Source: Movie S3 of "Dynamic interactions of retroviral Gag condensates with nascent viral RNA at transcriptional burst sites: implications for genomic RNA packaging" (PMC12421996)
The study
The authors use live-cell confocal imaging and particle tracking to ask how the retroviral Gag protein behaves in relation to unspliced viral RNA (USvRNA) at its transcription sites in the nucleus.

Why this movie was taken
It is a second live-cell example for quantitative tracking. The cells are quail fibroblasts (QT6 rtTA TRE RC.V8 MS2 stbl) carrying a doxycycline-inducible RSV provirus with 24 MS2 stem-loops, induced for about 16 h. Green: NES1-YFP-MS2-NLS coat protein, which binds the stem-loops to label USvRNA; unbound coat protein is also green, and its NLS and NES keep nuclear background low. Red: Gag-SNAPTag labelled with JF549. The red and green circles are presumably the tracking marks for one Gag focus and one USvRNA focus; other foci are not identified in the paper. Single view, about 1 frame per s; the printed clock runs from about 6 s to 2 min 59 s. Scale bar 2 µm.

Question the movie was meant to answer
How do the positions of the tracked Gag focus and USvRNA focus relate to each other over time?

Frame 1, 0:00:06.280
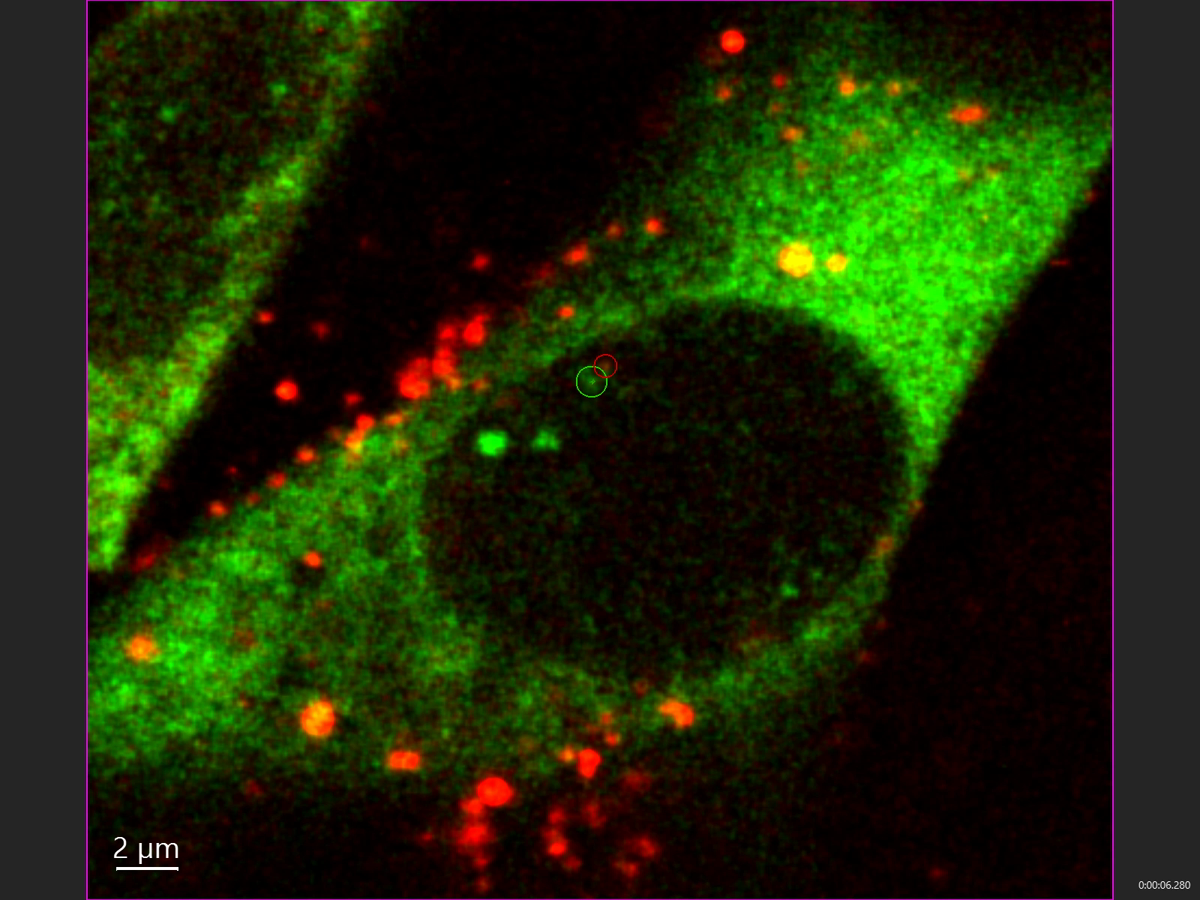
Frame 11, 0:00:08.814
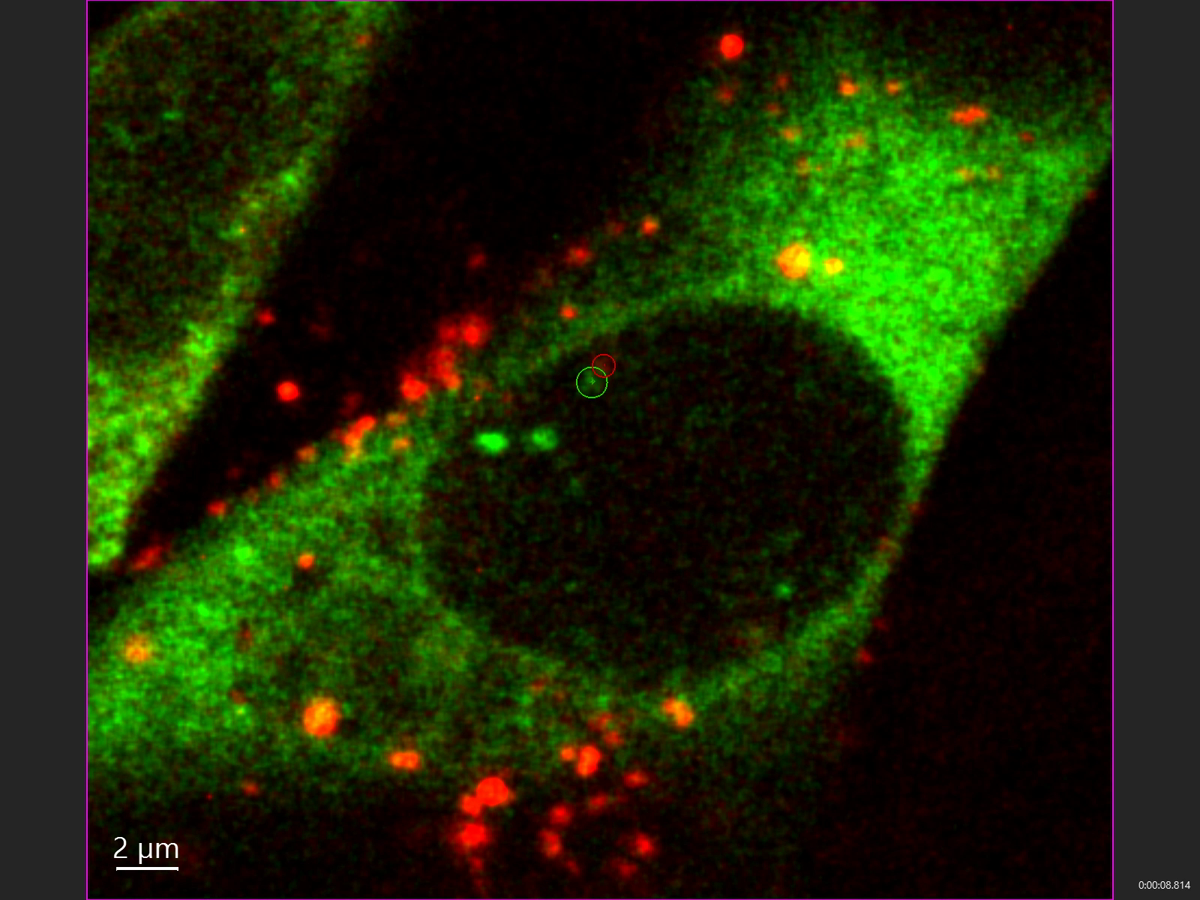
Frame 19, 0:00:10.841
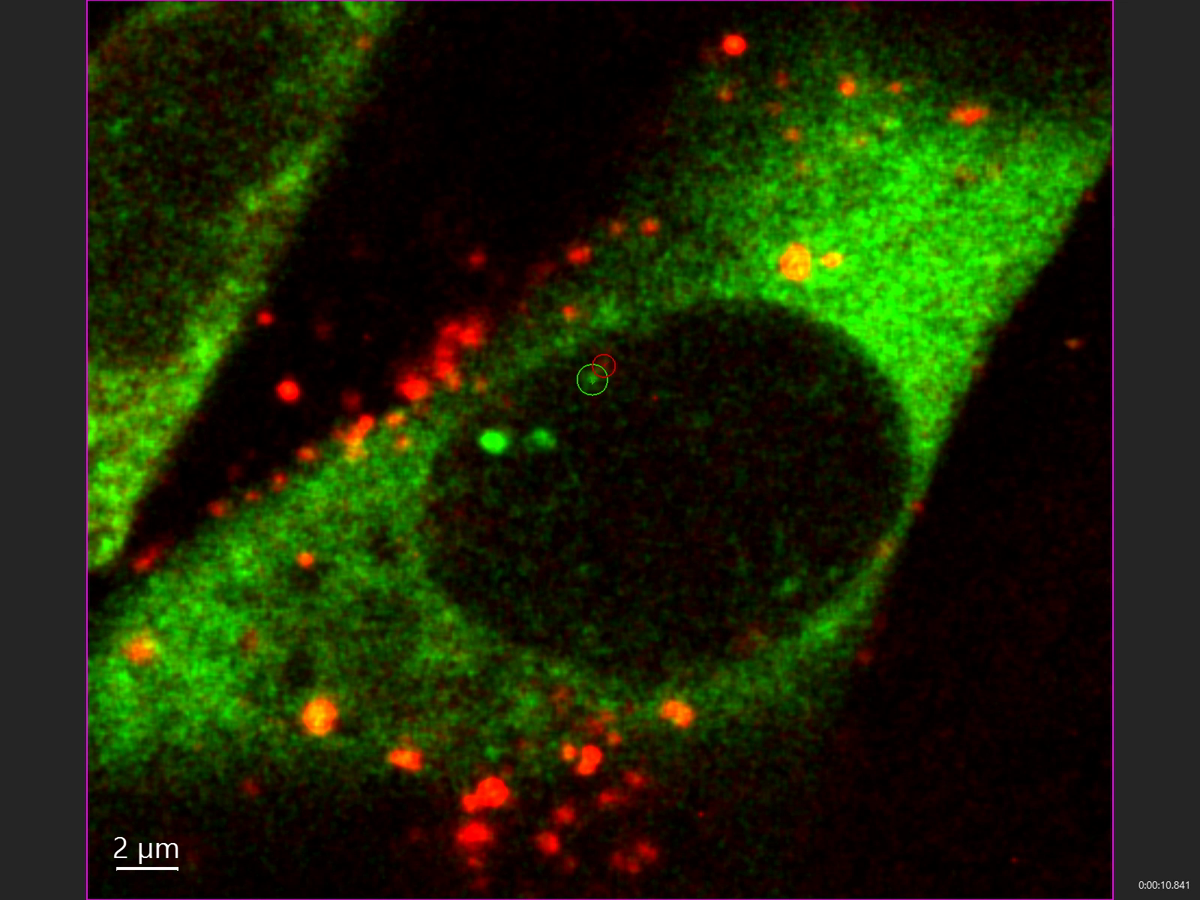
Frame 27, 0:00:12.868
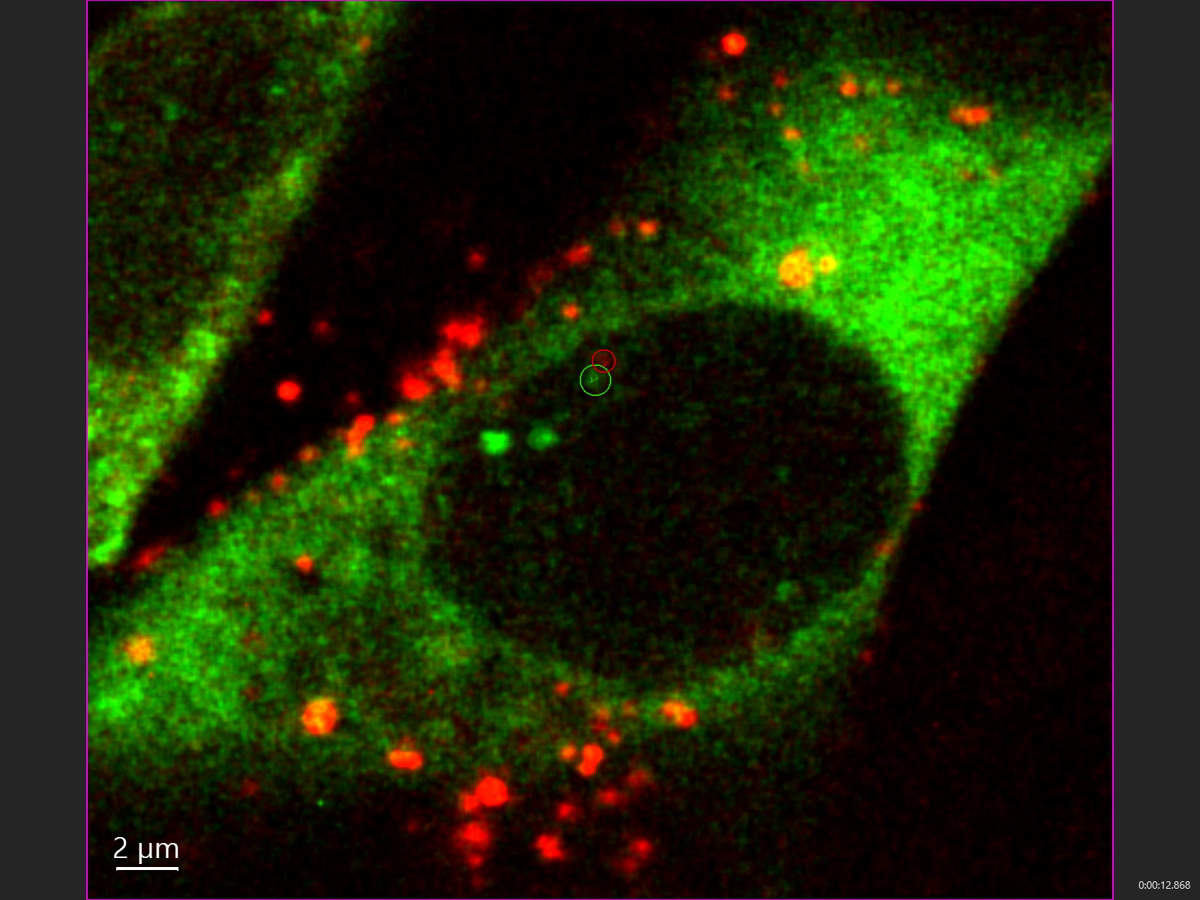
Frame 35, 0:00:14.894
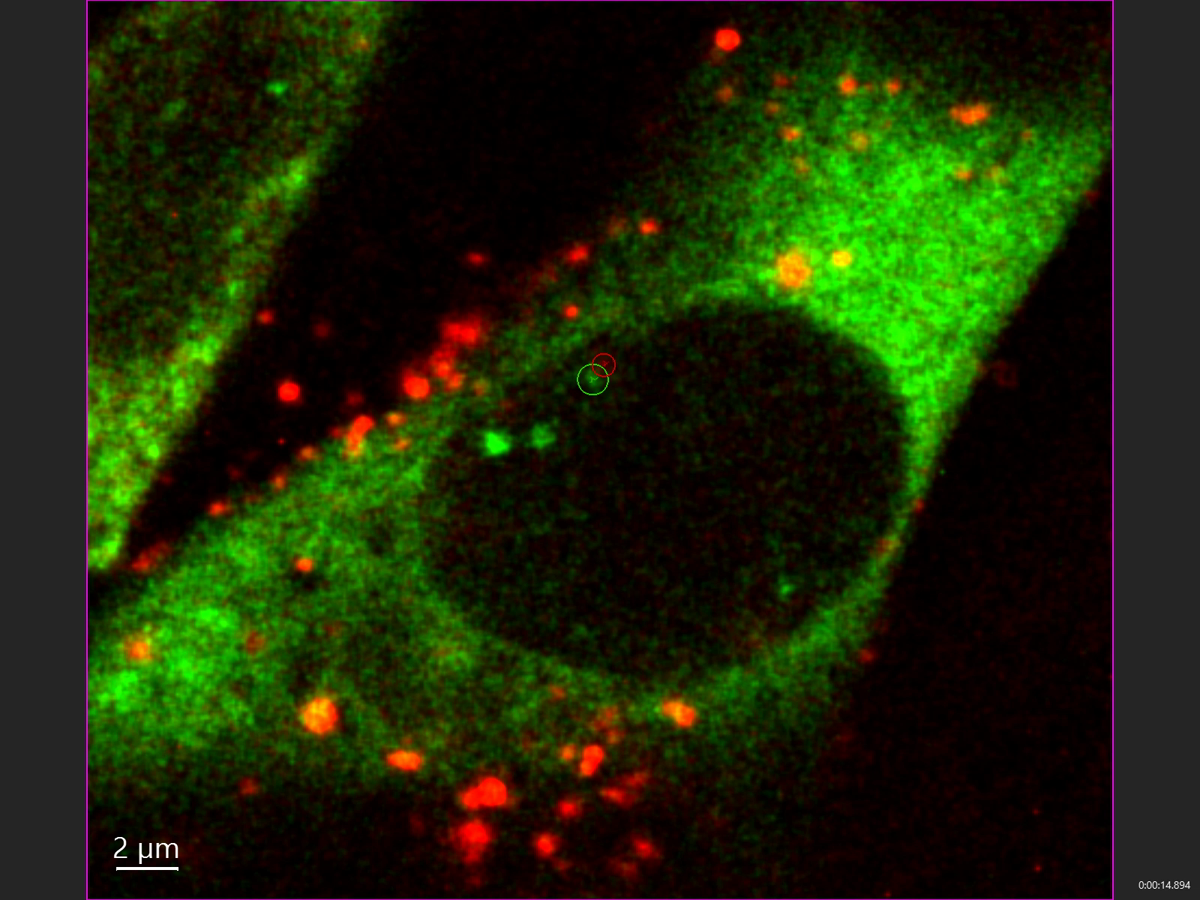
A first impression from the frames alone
Gag and USvRNA share one small nuclear territory for almost three minutes without moving as a rigid unit. Seen: the two marks stay mostly 0.3-0.7 µm apart, approach and part repeatedly, and neither merge for good nor escape. Gag changes flanks near 1:10-1:20. Between 2:42 and 2:59 the RNA swings around a nearly still Gag while the bright USvRNA pair barely moves. Inference: a flexible tether, or Gag exploring an RNA-rich zone by repeated short contacts, fits better than a chance passage or one compact complex. Two separately anchored objects in one chromatin pocket remain possible.

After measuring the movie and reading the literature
Viral protein drifts slowly past nearby viral RNA
In one cell, a Gag spot and a faint viral-RNA spot stay within about half a micrometre of each other inside the nucleus for three minutes without moving as one body, and whether anything links them is not settled.

In one quail cell, a red Gag spot and a green viral-RNA spot sit just inside the nuclear rim. The first reader saw them stay close for almost three minutes without moving as one body, and preferred a flexible tether or repeated short contacts.

The decisive tests cannot be run here: there is no depth, no random pairing and no RNA-binding mutant. What follows is one pair, 164 usable images.

Seen: the two stay a median 0.515 µm apart by the printed bar. That bar disagrees with the paper's plot, on whose scale the 5-95% range is 0.24-0.51 µm. The bearing turns from 54° to 153°, mainly because Gag drifts half a micrometre, roughly along the rim; at the end the RNA moves while Gag stays still. One rigid complex is excluded.

Not settled: a link. Raw displacements show no significant coupling, but smoothed ones do over the whole movie: 0.21-0.25, p 0.008 at lags 5 and 10. That exceeds Gag's coupling to one bright RNA focus but not clearly to the other. Leaving out 98-132 s removes it at lags 10 and 20; at lag 5 it persists weakly. So the coupling lies largely in the one long approach. That stretch also has the faintest RNA mark (66% of images above background, 93% elsewhere), so contact and a wandering mark are hard to separate. Nine of 13 contact images do have detectable RNA, which speaks for contact.

Closeness alone proves little. Rotated versions of Gag's path stay within 0.7 µm in 44% of cases, and unrelated focus paths in about 58%, though the real pair is tighter than most. Both kinds of foci sit near the rim in general. Movie S1 gives mixed results on co-motion. Movie S4, the same cell, could not be tested.

The source paper states and plots the closeness and to-and-fro motion of this very pair, and for Movie S1 suggests an active mechanism. The nearest other paper opened reports Gag and RNA leaving the nucleus together.

Best reading, about 45%: two separately held slow objects, Gag drifting past a confined RNA focus, perhaps touching it. Real transient contact or attraction has about 30%, a lasting tether 20%. The observation is ordinary for this paper; the added value is a caution about inferring a link from closeness.

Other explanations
(1) Real transient contact or attraction, as the paper reads it, about 30%. For: co-motion is strongest when 98-132 s is included (0.24 at lag 10 against 0.10 without) and 9 of 13 contact images have detectable RNA; overlap is seen in frames 379 and 427. Against: the same stretch has the least reliable RNA mark, so the tracker drawing the green mark toward Gag would give the same signal. (2) Lasting flexible tether or shared RNA zone, about 20%. For: tighter than most surrogates, lag-5 co-motion persists. Against: co-motion at lags 10-20 disappears outside the contact period, S1 centroids show none. Localisation noise could hide a soft tether (RNA one-image MSD 0.020 µm² against a plateau of 0.06). (3) One rigid compact complex, under 3%: bearing turns about 100°, RNA moves while Gag is still. (4) Depth offset: untestable in one plane, compatible with any of the above. (5) Stage drift: cannot move one focus while three stand still. (6) Red-to-green bleed-through: little in two of three red patches (164 vs 7; 170 vs 21; the third 105 vs 42 may include cell signal); not fully excluded.

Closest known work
PMC12421996 (opened, the source): same pair, same closeness and to-and-fro motion. Left over: bearing, co-motion and surrogate-path checks, and the scale-bar mismatch. PMC7157774 (opened, nearest other paper): RSV Gag and vRNA moving together as one complex out of the nucleus; here they do not move as one body. PMC7696413 (opened): HIV-1 Gag with unspliced RNA at transcription sites, co-localisation percentages in the passages read. PMC5583259 and PMC4552938 (not opened, abstracts): two-locus contact and tether statistics in chromatin, not Gag.

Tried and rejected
My earlier statement that no co-motion is specific to the pair was too strong and is withdrawn: the whole-movie smoothed correlation is significant at lags 5 and 10. Also rejected: S1 ring tracks as primary evidence (poor scores; intensity centroids used); S4 Gag tracks, which collapsed onto one circle (only the burst-burst control is kept, 0.42 at lag 20); the red spot chosen as cytoplasmic control, which jumped. Whether the S3 pair already exists in S4 is unsettled.

